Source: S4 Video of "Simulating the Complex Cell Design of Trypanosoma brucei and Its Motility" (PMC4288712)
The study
The authors build a computer model of the single-celled parasite Trypanosoma brucei, an elastic spindle-shaped body with an attached flagellum in a simulated fluid, and compare its movement with that of live cells.

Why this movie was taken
It sets the bloodstream-form model beside real bloodstream-form cells in culture medium with 0.4 weight-% methylcellulose, which brings viscosity to that of blood, about 5 times that of plain medium. Three panels: top, an unlabelled live cell in transmitted light, recorded at 500 fps; middle, the simulation, with cell body red and flagellum blue, driven by a bending wave imposed along the flagellum; bottom, a different live cell with a fluorescent surface dye (shown in blue), recorded at 200 fps. The thick end of the cell is posterior, the thin end anterior; the flagellum extends freely beyond the anterior tip. No clock or scale bar is visible in the frames seen, and how the panels were matched in time is not stated.

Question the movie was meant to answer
How do the path and the changing body shape of the model compare with those of real cells in this medium?

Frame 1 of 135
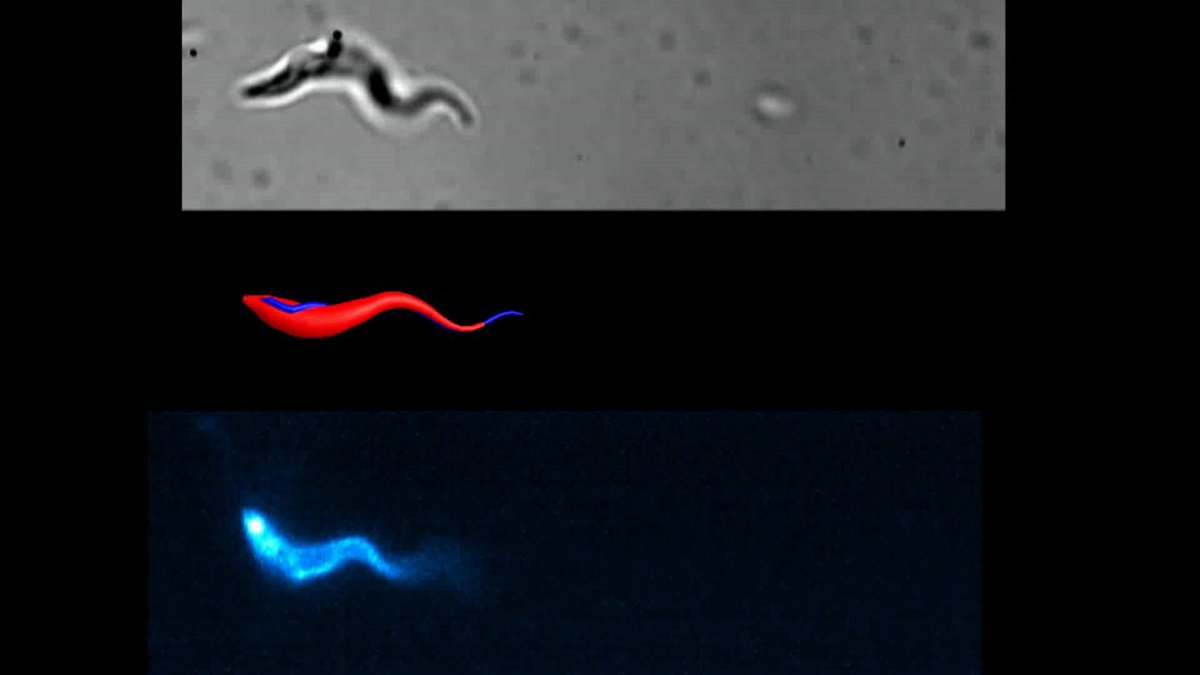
Trypanosoma brucei swims by bending its whole body with one flagellum. In this parasite, known from other work, the flagellum emerges from a pocket near the thick posterior end and runs forward, attached along a body stiffened by a corset of microtubules beneath the membrane. Dynein motors bend its axoneme, and because it is attached, each bend is passed to the body. Waves travelling from the free anterior tip toward the base drive the cell tip-first, and the flagellum's partly helical course adds rotation. The experiment asks whether an elastic body and an imposed bending wave are enough to reproduce the path and shape changes of live cells at blood-like viscosity.

All three bodies are already bent into waves, tighter along the slender anterior than the thick posterior, as expected if the body resists bending more where it is wider. The model's flagellum appears on one side near the posterior and extends beyond the anterior tip, showing its course around the body. The dyed cell's anterior fades, probably because it is thin and moving or out of focus; its bright posterior spot could be dye taken up through the flagellar pocket, or simply thicker cell. One frame cannot reveal wave direction or swimming.

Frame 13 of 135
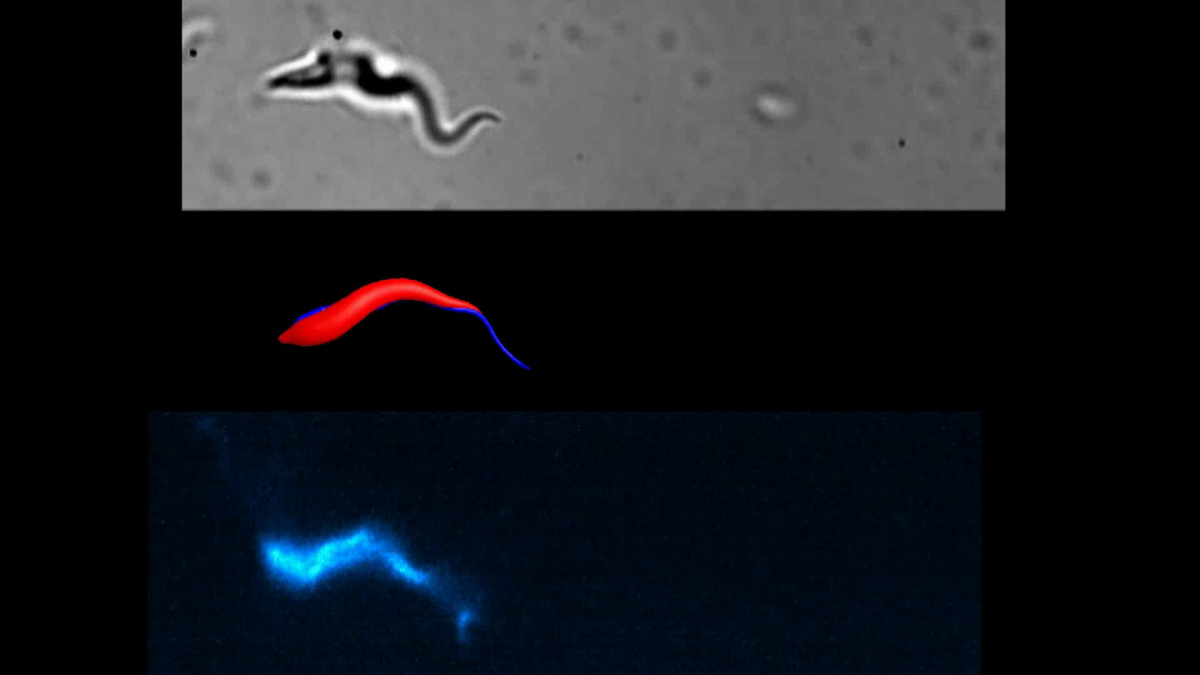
All three trypanosomes now show bends running from the anterior tip toward the posterior, the tip-to-base wave expected to push the cell tip-first. In the unlabelled cell, the tip curls over and leaves a new bend that moves back along the slender anterior as the cell creeps forward by about a tenth of its length. A bend in the dyed cell likewise travels back to mid-body. In the model, a bend starting in the free flagellum passes into the body and becomes one broad arch, while the live unlabelled cell keeps its bend tight and anterior.

Each beat gains little because drag dominates at this scale. The model's posterior flagellum shifts from the facing surface to the far edge, suggesting body roll. The dyed cell's posterior spot fades while its anterior sharpens, so thickness alone does not explain the spot; the cell is probably rotating or tilting through focus. Uncertain panel timing prevents a speed comparison.

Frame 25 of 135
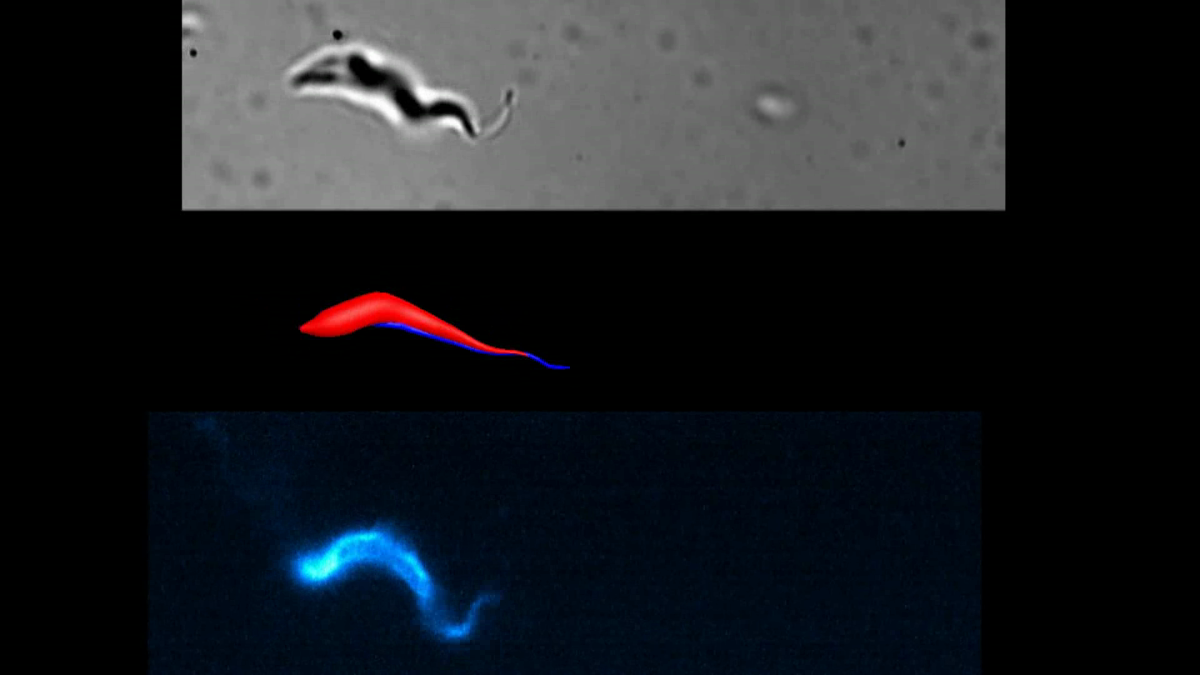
The trypanosomes keep advancing because new bends form at the flagellar tip while older ones run rearward. In the unlabelled cell, the tip swings over and the free flagellum hooks back up, leaving a new anterior bend. The previous one has reached mid-body and flattened, so the earlier contrast of bends staying anterior was partly a matter of phase. This looks like roughly one beat, gaining about a tenth of a cell length.

In the dyed cell, the posterior bend disappears into the thick end and the anterior straightens before its tip hooks over. Its main arch hardly moves relative to the field as the body advances, so it shifts backward along the cell with little slip. The model's arch likewise shifts rearward and sharpens as its anterior extends, reproducing the sequence with fewer, broader bends. Its posterior flagellum disappears and briefly reappears at the far edge, so its roll may include rocking. The dyed posterior brightens again, favouring tilt or rotation through focus over dye loss.

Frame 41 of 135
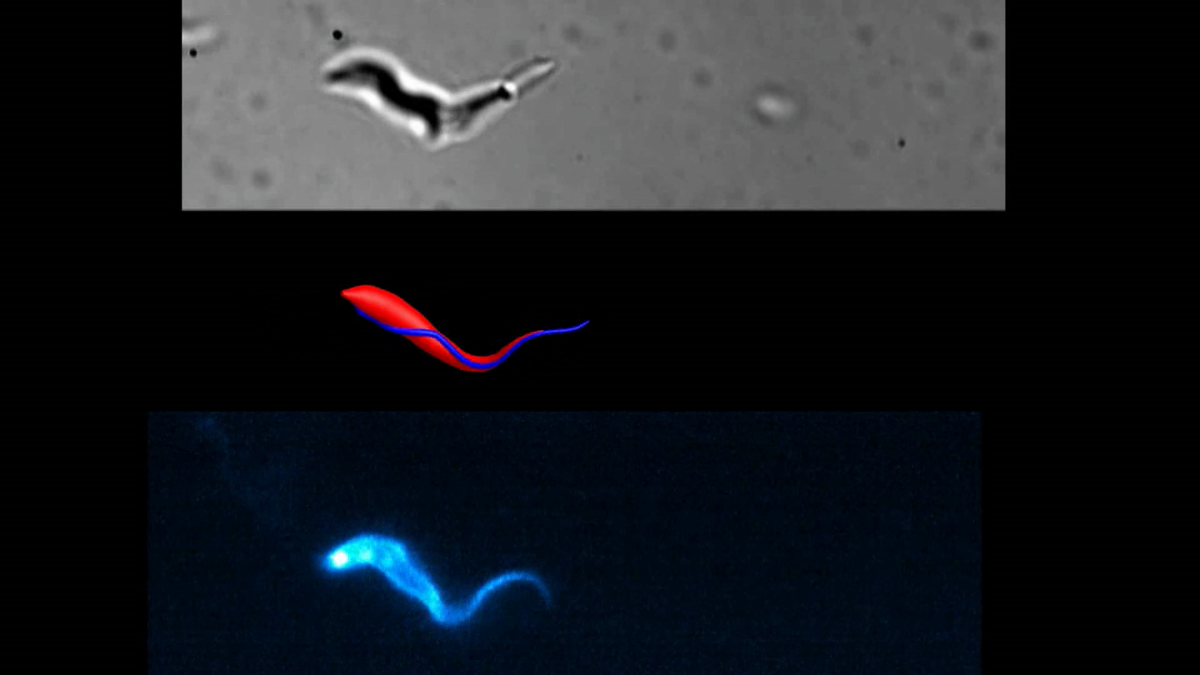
The trypanosomes keep drawing themselves forward by sending tip-made bends rearward, each cell advancing by about a seventh of its length. The dyed cell's tip flips down, up and over again, roughly one beat; its newest trough slides back to the base of the slender anterior. That trough also moves backward relative to the medium, correcting my "little slip" reading: much of the wave slips instead of becoming forward travel.

The unlabelled cell's anterior swings from a hook into a straighter arm, its parts changing contrast differently, probably because it bends out of the focal plane. The model's flagellum moves from the body's edge onto its facing surface, supporting roll, and its new bend passes from the free flagellum into the body while the posterior tilts. Model and dyed cell now share an anterior trough, though the dyed tip curls more.

The dyed posterior spot sharpens into a compact point, favouring localised dye, perhaps at the flagellar pocket, coming into focus.

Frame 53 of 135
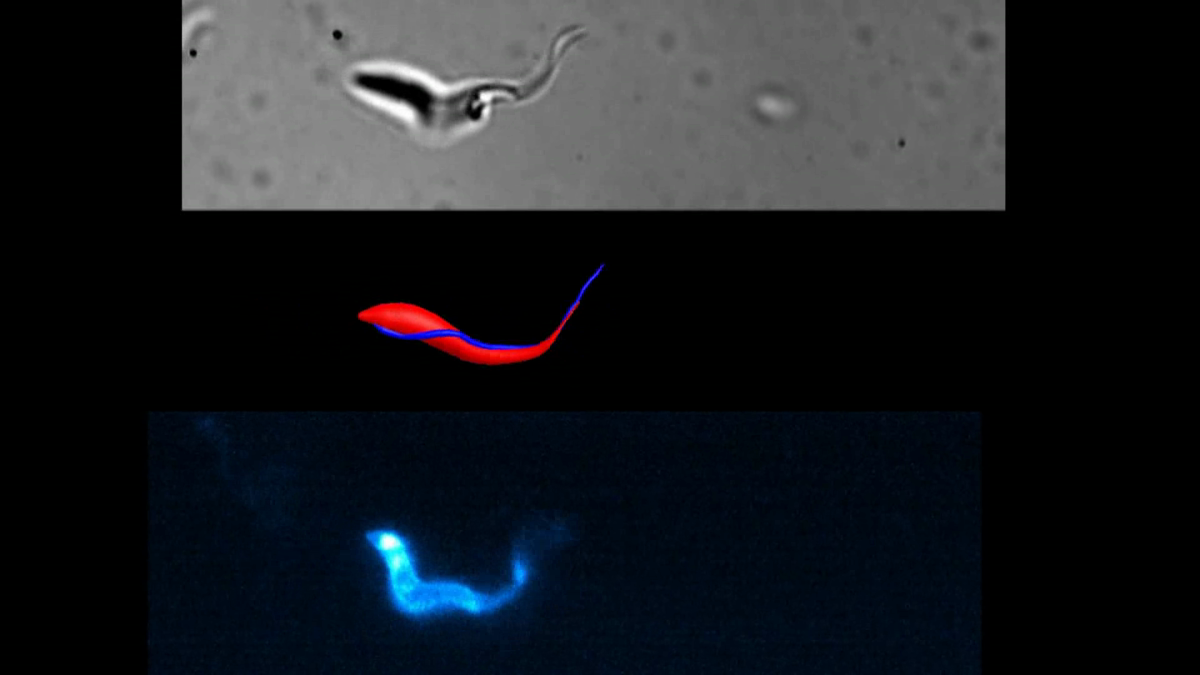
The trypanosomes keep propelling themselves by launching bends at the tip and passing them into ever thicker body. In the dyed cell, the main trough travels about a third of the body length rearward along the cell and folds the thick posterior sharply as the cell gains about a sixth of its length. My first-frame idea that the wide posterior hardly bends was therefore too strong.

In the model, a new trough enters the anterior from the free flagellum and replaces the one I compared with the dyed cell, while the old one flattens in the thick body. The model gains less distance. Its flagellum keeps near the lower edge posteriorly, but its anterior course shifts from the lower half of the facing surface to the upper edge, so the body is still rolling slowly, or the anterior is twisting with the beat.

The live waves also leave the focal plane: the dyed tip swings up into a bright point with blurred flagellum beyond, and the unlabelled cell's refractile anterior knot moves rearward, probably marking a bend along the line of sight. The dyed posterior spot now lies just ahead of the tapered end, fitting the flagellar pocket.

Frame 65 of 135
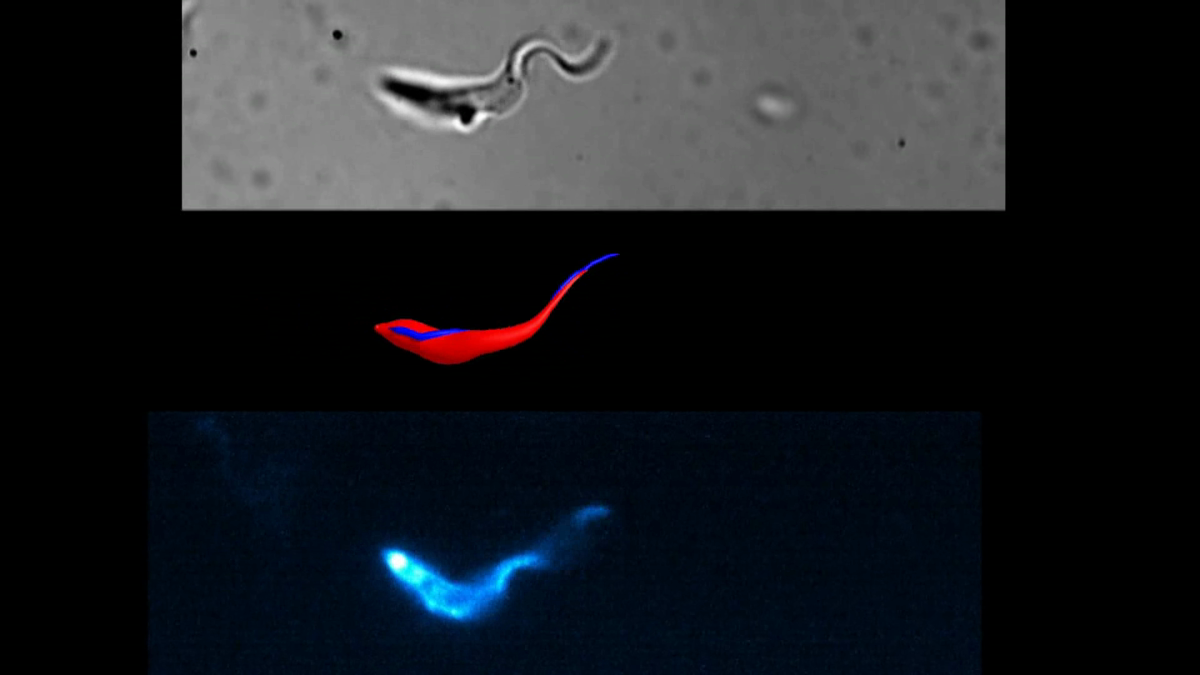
The trypanosomes keep feeding tip-made bends into the body, and this beat shows what happens to old ones: they run out in the thick posterior. The dyed cell's sharp posterior fold opens while the trough ahead of it slides back, leaving one broad V and a fresh S-bend in the anterior. Bright points form near its tip and move rearward, fitting a wave that also bends out of the focal plane.

The unlabelled cell's tip hooks over and then up, adding a full S-wave as the cell gains about a tenth of its length. Its refractile knot stays almost still in the medium while the body slides past, so it is probably part of the wave, not an organelle.

The model passes its trough rearward too but gains only about half as much, although its free flagellum hooks over twice, so each of its beats carries it less far. Its posterior flagellum crosses toward the upper edge and its mid-body stretch disappears behind the body, so roll is again evident. It has almost regained its course of the first frame, as one full turn would produce, though rocking remains possible.

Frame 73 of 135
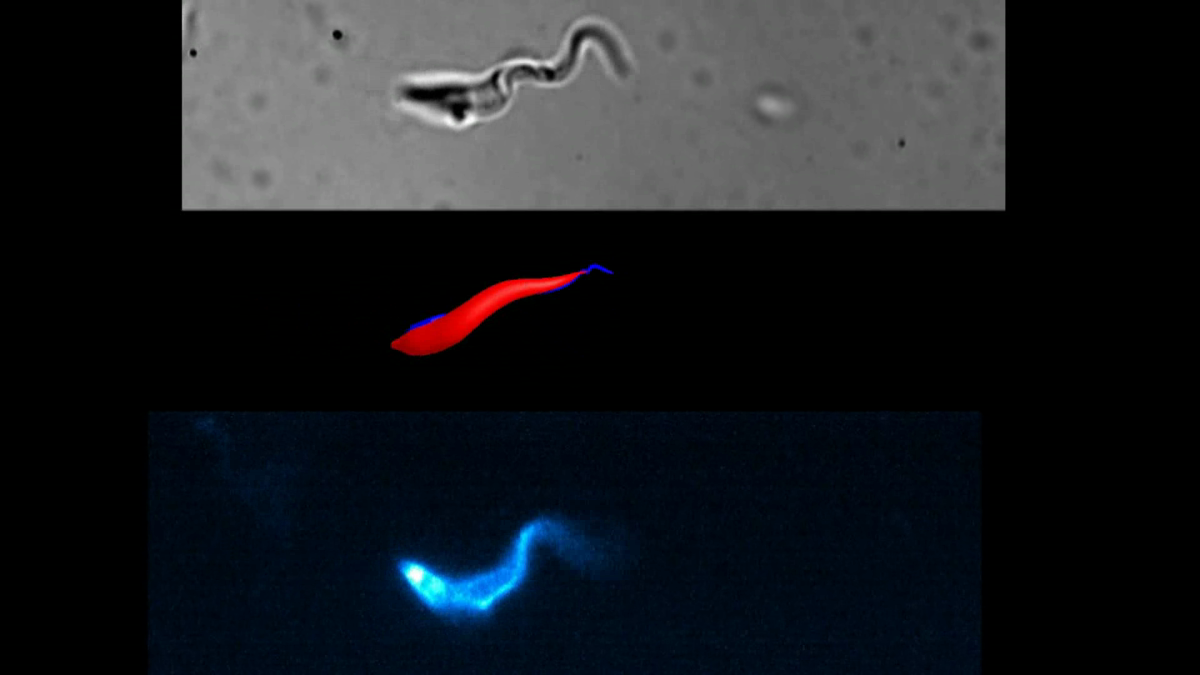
The live trypanosomes are about half a beat further on: each tip has swung from up to down, launching a new crest while older bends die out in stiffer body. In the unlabelled cell, the crest behind it moves rearward and flattens where the body thickens. Its refractile knot shrinks as the cell gains about a twelfth of its length, and another appears in the anterior trough, supporting a wave feature rather than an organelle.

The dyed cell's anterior trough runs back into the older V, leaving one broad U, so successive bends can merge instead of reaching the posterior separately. Its tip blurs as it swings down, probably leaving focus.

The model's trough runs out through its posterior and a crest enters its anterior. Its posterior end moves forward but its tip does not, so this is partly shape change. At frame 67 its posterior flagellum lies as it did in the first frame, and it then slips to the upper edge and behind, repeating that opening sequence. The model has therefore probably made one full turn in about 66 frames, always in the same sense, which favours roll over rocking. At about seven frames a beat, that is nine or ten beats; live cells in other work need 8 ± 2 beats per turn (PMC3499580).

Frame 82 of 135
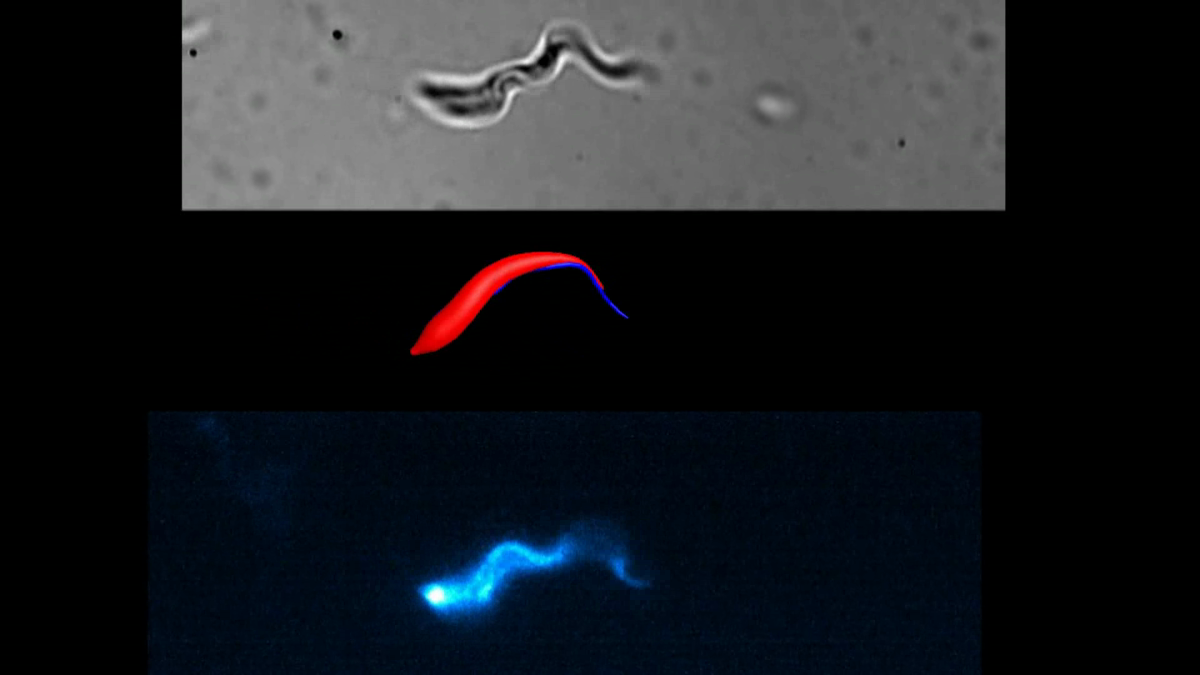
The trypanosomes keep advancing by about a twelfth of their length as new crests run rearward, and the dyed cell now gives the clearest evidence of a three-dimensional beat. Its blurred anterior swings up, then its tip reappears as a bright point that lengthens into a sharp, downturned line. A blurred arch remains between this and the sharp body, so the wave probably leaves the focal plane and returns. Behind it, the crest slides back, a new trough forms and the broad U shrinks.

The unlabelled cell's crest also moves back through the medium, while its tip flattens out of its downward hook into a new trough. Its posterior contrast changes from a dark mass to parallel bands, probably through rotation or tilt.

In the model, the free-flagellum crest enters the body and becomes one broad arch as the older crest flattens. Its posterior flagellum disappears behind the upper edge, continuing the earlier sequence and further favouring roll. Both live anteriors still carry shorter bends than the model's.

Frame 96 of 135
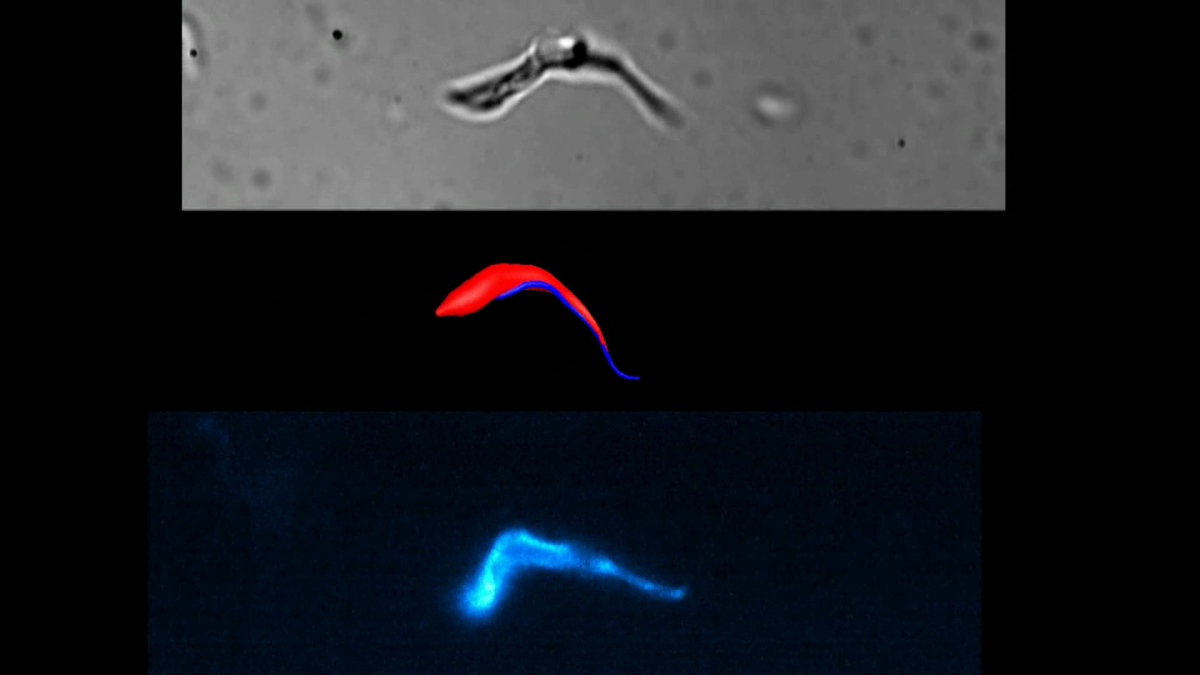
The trypanosomes all turn a two-crest wave into one broad arch, as the trough between crests disappears and an older bend runs into the thick posterior. In the unlabelled cell, the tip swings down and the anterior trough fills in, leaving a strong refractile knot at the crest. The trough has probably merged with its neighbours or turned along the line of sight. The cell gains about an eighth of its length.

The dyed cell gains about a seventh while its posterior folds steeply down and its spot blurs. A gap opens behind its bright tip, then fills as a bright point moves rearward, further supporting a three-dimensional wave.

The model reproduces this merging: its old crest sharpens in thick body before a crest from the free flagellum joins it. Its flagellum is still hidden behind the posterior, but at mid-body it now emerges along the lower edge and starts onto the facing surface, as it did one turn earlier, favouring continued roll in one direction. The live anteriors no longer look more tightly bent than the model's, so that contrast depended partly on phase.

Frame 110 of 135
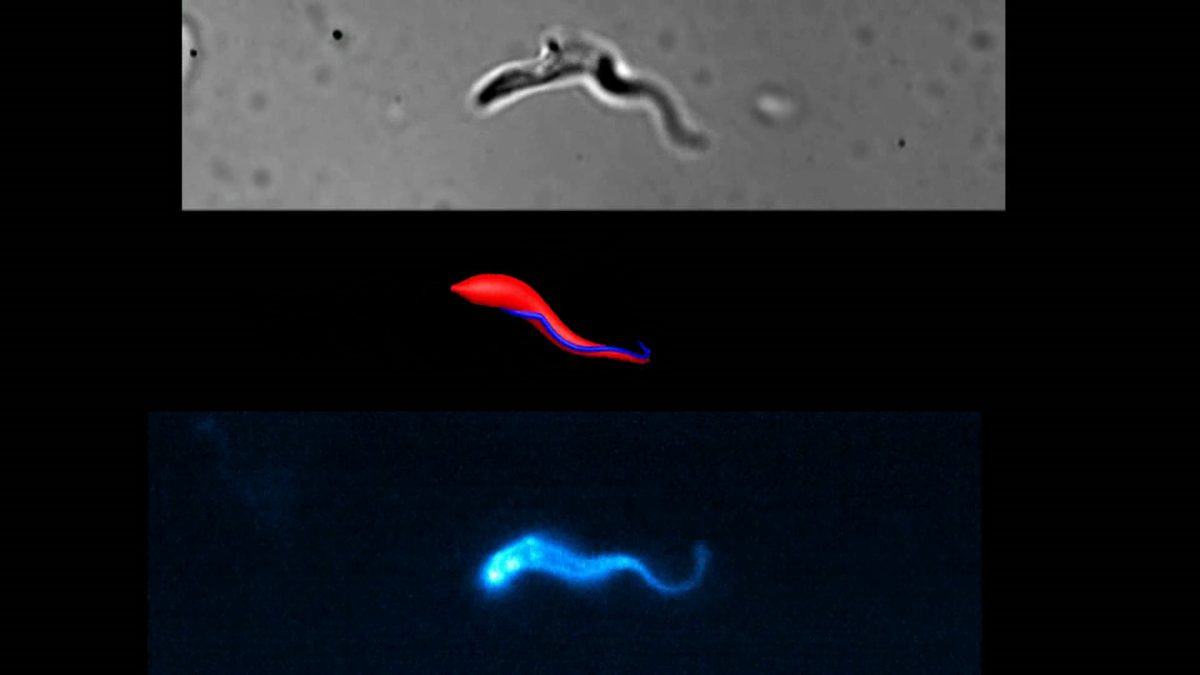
The live trypanosomes rebuild short waves at the tip while old bends run out posteriorly. The dyed cell's tip flips up, over and down, then up again, roughly one beat; its new trough slides rearward through the medium and the steep posterior fold opens. Both live cells gain roughly a tenth of their length.

The unlabelled cell's crest now has two dark knots that drift rearward with the wave, a thin arch lying above the body between them. This could be the flagellum and its attached edge seen in profile.

The model also passes a trough rearward but gains less, partly by straightening. Its free flagellum foreshortens, then hooks back, so its wave too leaves the viewing plane, while its attached flagellum moves further onto the facing surface, continuing the roll. Tighter live anterior bends return, so that contrast is not just phase.

The dyed posterior spot resolves into several points, so the pocket alone may not explain it; endocytic compartments, known to lie nearby, could contribute.

